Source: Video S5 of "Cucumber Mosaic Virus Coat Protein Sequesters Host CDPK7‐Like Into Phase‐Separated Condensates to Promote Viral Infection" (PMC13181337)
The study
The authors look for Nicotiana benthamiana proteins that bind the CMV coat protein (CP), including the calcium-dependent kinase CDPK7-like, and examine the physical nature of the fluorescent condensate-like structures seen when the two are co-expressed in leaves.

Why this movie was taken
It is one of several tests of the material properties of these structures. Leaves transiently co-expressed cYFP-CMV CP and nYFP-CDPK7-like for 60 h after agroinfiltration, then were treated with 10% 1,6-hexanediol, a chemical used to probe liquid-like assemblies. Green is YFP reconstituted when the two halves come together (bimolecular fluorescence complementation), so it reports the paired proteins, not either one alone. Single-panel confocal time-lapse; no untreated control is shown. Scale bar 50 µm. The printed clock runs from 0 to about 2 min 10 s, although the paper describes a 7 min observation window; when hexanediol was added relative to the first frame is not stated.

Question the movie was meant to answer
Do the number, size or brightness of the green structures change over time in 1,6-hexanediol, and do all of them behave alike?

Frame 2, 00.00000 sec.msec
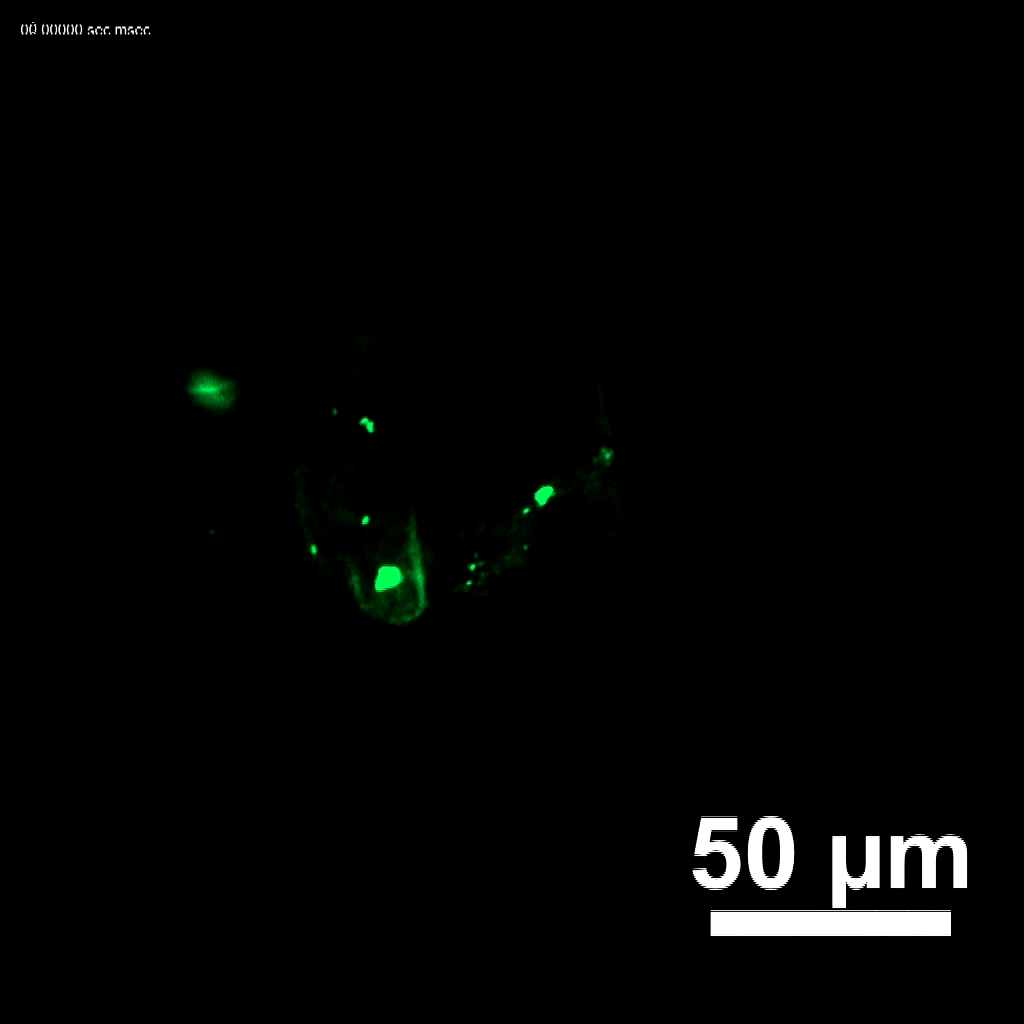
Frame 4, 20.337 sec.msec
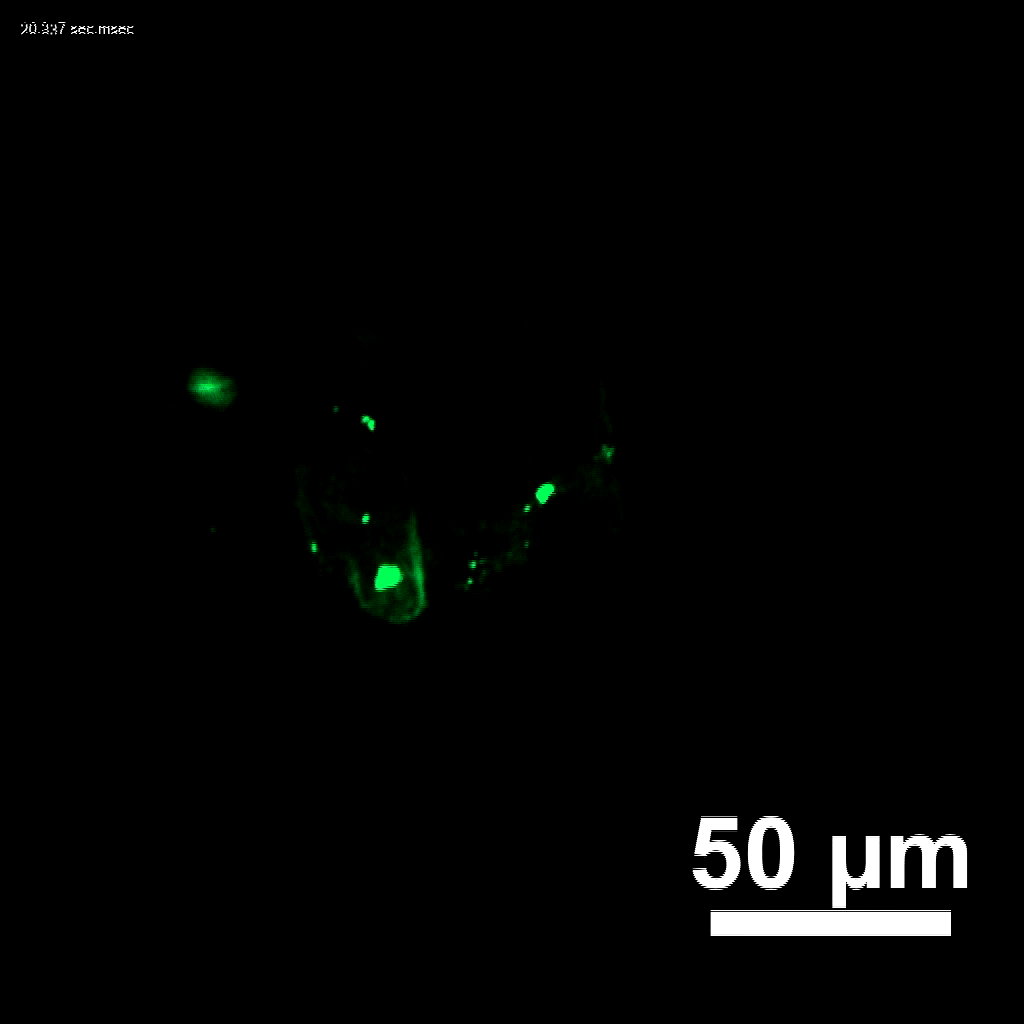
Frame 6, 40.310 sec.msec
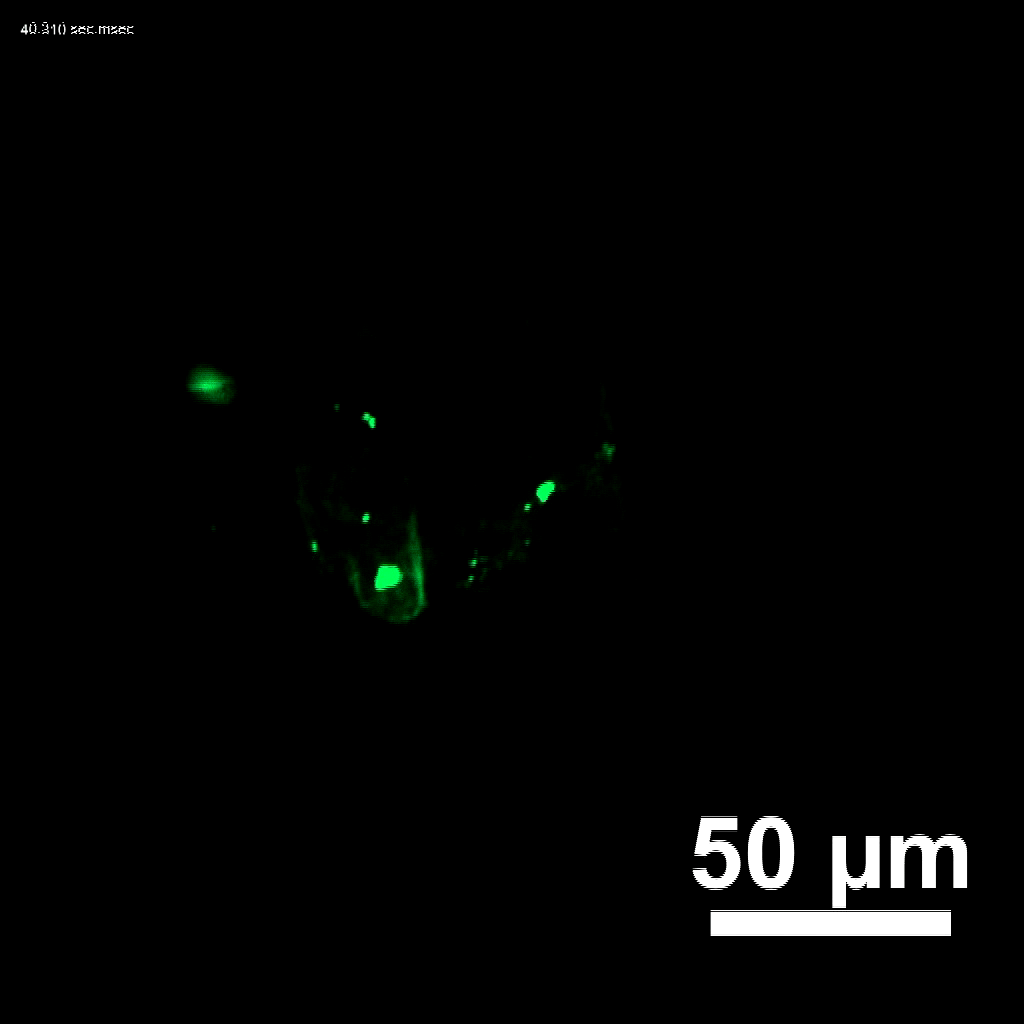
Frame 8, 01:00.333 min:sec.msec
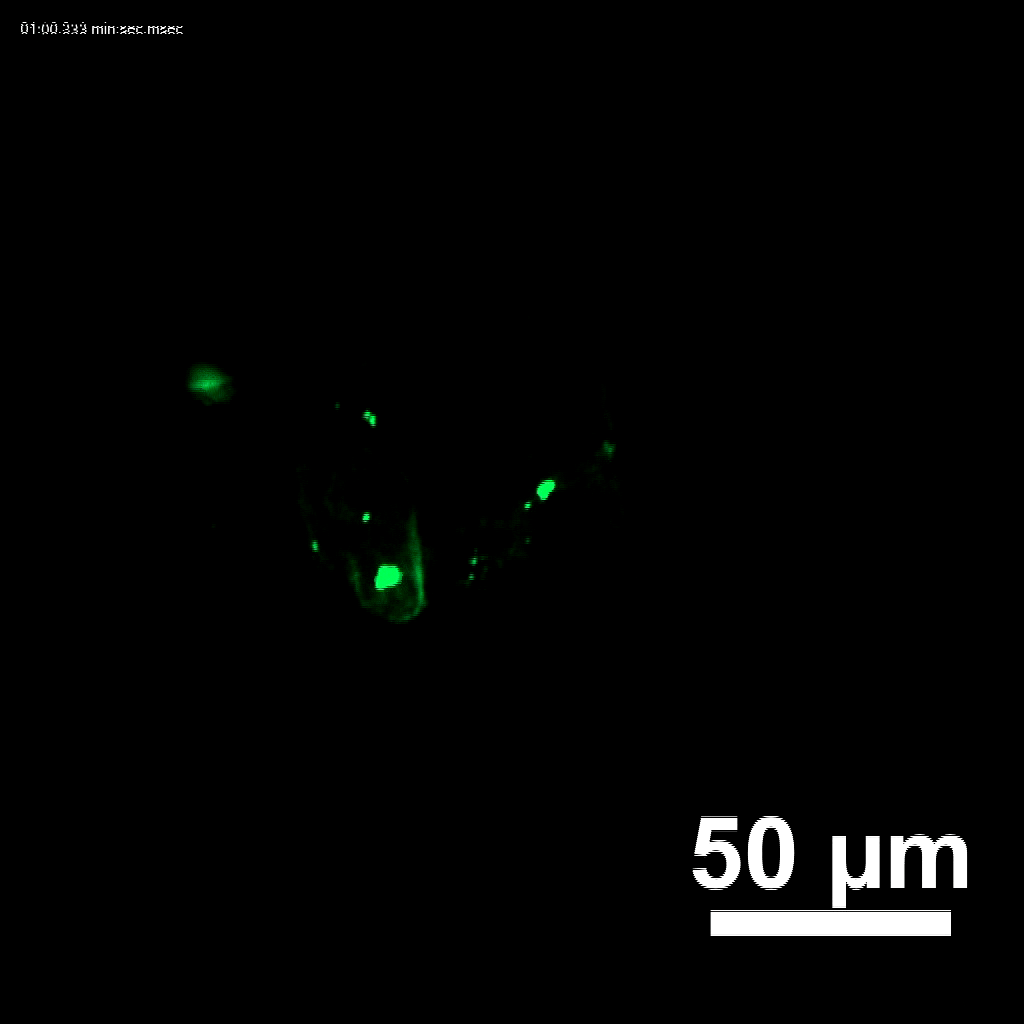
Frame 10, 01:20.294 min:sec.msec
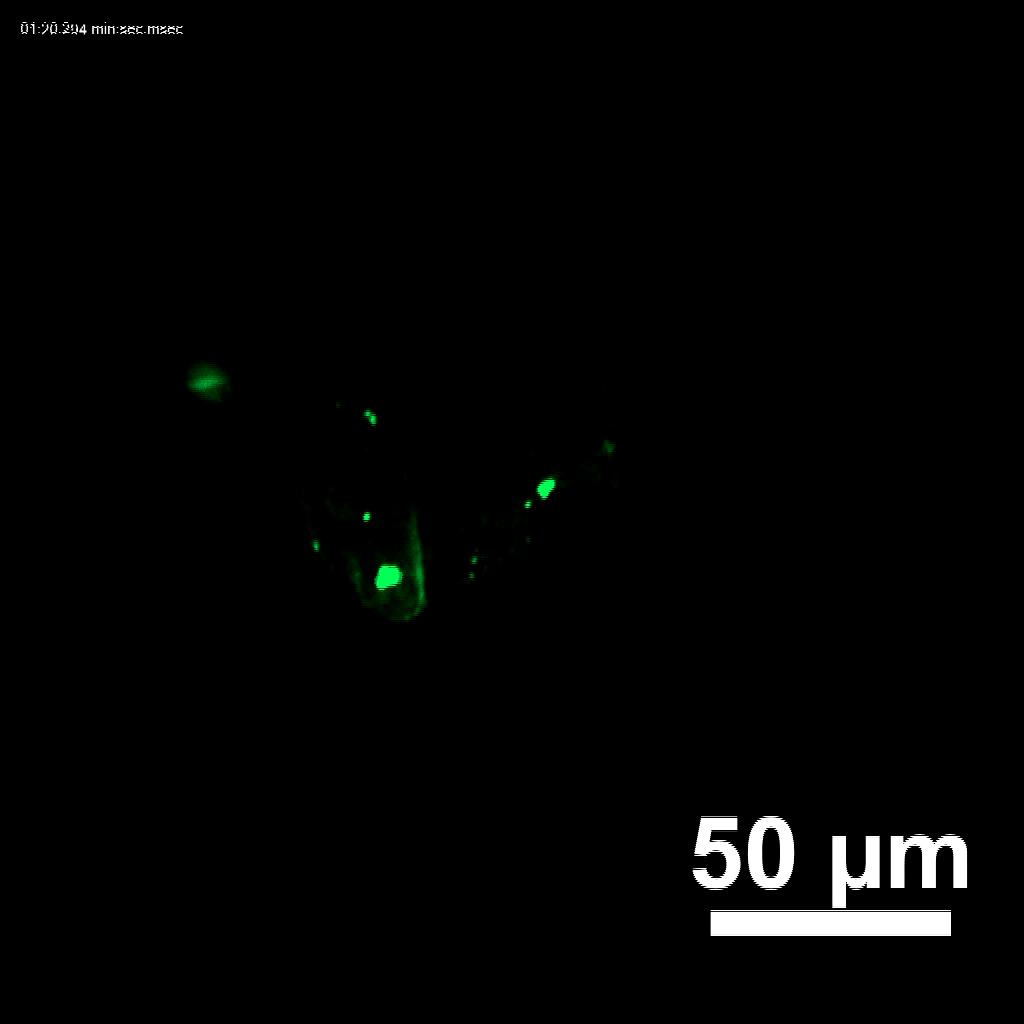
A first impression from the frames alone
The dilute pool of coat protein–kinase pairs is lost before the large bodies and never refills while they lose signal. Seen: the lobe's peripheral pool weakens from early on and is faint by 2 min 10 s, while both large bodies are still saturated. From the full-movie record in the summary: the pool is gone shortly after 3 min 30 s, the second body by about 5 min 50 s and the lobe body by about 8 min 30 s, with no rise around them. Established: rejoined split YFP is essentially irreversible, and a drug that weakens condensate contacts should move molecules into the dilute phase. Inference: the dominant process probably removes or silences YFP (bleaching, quenching, leakage from the cell, focus loss) rather than only moving pairs out of the assemblies. Dilution into a large or out-of-focus cytoplasm could hide some release.

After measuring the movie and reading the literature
Faint and compact signals fade together in hexanediol
In the single hexanediol movie, thin cytoplasmic fluorescence fades over about the same period as small compact spots, while the two brightest bodies last longest; no signal visibly refills, but clipping and one optical plane prevent a choice between dissolving, bleaching, leakage and focus loss.

The decisive tests are missing: there is no mock-treated series, whole-cell stack or inert reporter, and only one hexanediol movie. What follows describes one field.

Hexanediol is used to ask whether assemblies are held by weak, liquid-like contacts. Melting alone should pass molecules from bodies to cytoplasm. Instead the thin cytoplasmic signal fades while two bright bodies remain. All 5 diffuse regions measured disappear before both brightest bodies: frames 10 to 22, against 34 and 48.

This does not make the dilute pool special. Its median half-drop is frame 11, and that of 8 other compact structures is frame 12; 7 of those 8 are also gone by frame 22. Across 15 structures, disappearance follows starting brightness (rho 0.88). The two bodies contain pixels at the display ceiling until about frames 21 and 31. Apparent shrinkage is also largely a display effect for the lobe body: brightening its late image reproduces its early outline with 0.88 overlap. The second body fits less well.

Some measurements resist this account. At matched brightness, objects keep between 56 and 99% over one minute. The wall fades no faster than body edges at first, but faster later. Brightness order would also arise if bodies with more protein truly dissolved later. Late bodies broaden slightly, as release or blur could produce.

No refill is seen from frame 16 onward away from remaining signal: local means rise at most 0.38 grey, and an injected 1 grey is recovered. Release confined to the visible network should have shown, at 2 to 3 grey. Release spread tenfold would not, and black clipping may hide more.

The secure inference is narrow: dense-to-dilute transfer alone cannot remove the pre-existing pool. Whether YFP bleached, leaked, was quenched or left focus is untested. Bleaching is plausible, since all 3 separate unbleached objects in the FRAP movie lost about half in five minutes. The wall's accelerating fade does not fit one exponential. Narrowing puncta argue only weakly against defocus. Structures move little compared with untreated leaves, hinting at injury, although magnification differs.

Figure 2B shows the same field and the paper reports fewer, smaller condensates, without discussing the lost diffuse signal. The nearest independent paper opened, PMC7898662, shows dissolved foci and suppressed chromatin motion in human cells. What remains is a caution about this one movie, not a demonstrated new process.

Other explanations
1. Photobleaching as a large contributor (about 30%). For: all 3 clearly separate unbleached objects measured in S3 lost about 45-53% in about 5 min, and some S1/S2 objects lost more than half. Against a single exponential: the unsaturated wall fades slowly then fast, whatever black offset from 0 to 400 is assumed. Laser power and display gamma are unknown.

2. Focus or tissue movement as a main cause (about 20%). For: structures shift several px; bodies blur; thin objects go early. Against: puncta and wall become narrower. That test is weak because clipping at both ends can also narrow an object.

3. True dissolution with diluted release as a substantial contributor (about 35%). For: known action of the drug; expected rise can be below 1 grey; half-maximum growth. Against: alone it does not explain loss of the pool.

4. Drained pool makes bodies dissolve later (about 8%). For: all 5 diffuse regions disappear before the 2 brightest bodies, and later body edges hold better than wall. Against: small compact structures halve together with diffuse ones; early body loss is saturated.

5. Leakage or YFP quenching from cell injury (about 30%). For: little motion. Against: no reporter or pH measurement; yeast at 5% hexanediol showed no notable cytosolic pH change.

Mechanisms may co-occur, so percentages overlap.

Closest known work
Nearest: PMC13181337 (source, opened), same field and loss of structures. Left over is only the joint loss of the diffuse signal and the absence of visible refill.

PMC7898662 (opened, passages): 2.5-10% hexanediol dissolves nuclear foci and suppresses chromatin motion in human cells. Same: droplet loss plus side effects. Differs: no fading cytoplasmic BiFC pool.

PMC7948595 (opened, passages): hexanediol impairs kinases and phosphatases and lowers protein thermal stability in vitro. Differs: no cellular dilute signal.

PMC10376917 (opened, passages): 5% for 10 min opens yeast nuclear pores, without notable change in cytosolic pH or ATP. Differs in organism, dose and readout.

PMC8369800: abstract only, time-dependent dissolution or aberrant aggregation. PMC12854901 and PMC13110190 were queried for hexanediol with no match, so give no comparison. In 6 searches I found no report of this pattern in leaves; that is not proof of absence.

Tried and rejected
One identical fractional fade for all objects: rejected by matched-brightness differences. Single-exponential fade of the wall: rejected in display values for all five black offsets tried. Defocus shown absent by narrow puncta: withdrawn as strong evidence because clipping can narrow objects. Untreated totals as proof against bleaching: withdrawn because they are saturated and several individual objects fade. Scale-bar-contaminated sums were redone; a refill test confounded by body motion was redone away from bodies. An isolated blemish in frame 56 was ignored. Novelty label: artefact refers to the pool-before-bodies order and apparent shrinkage, not to the fade itself.

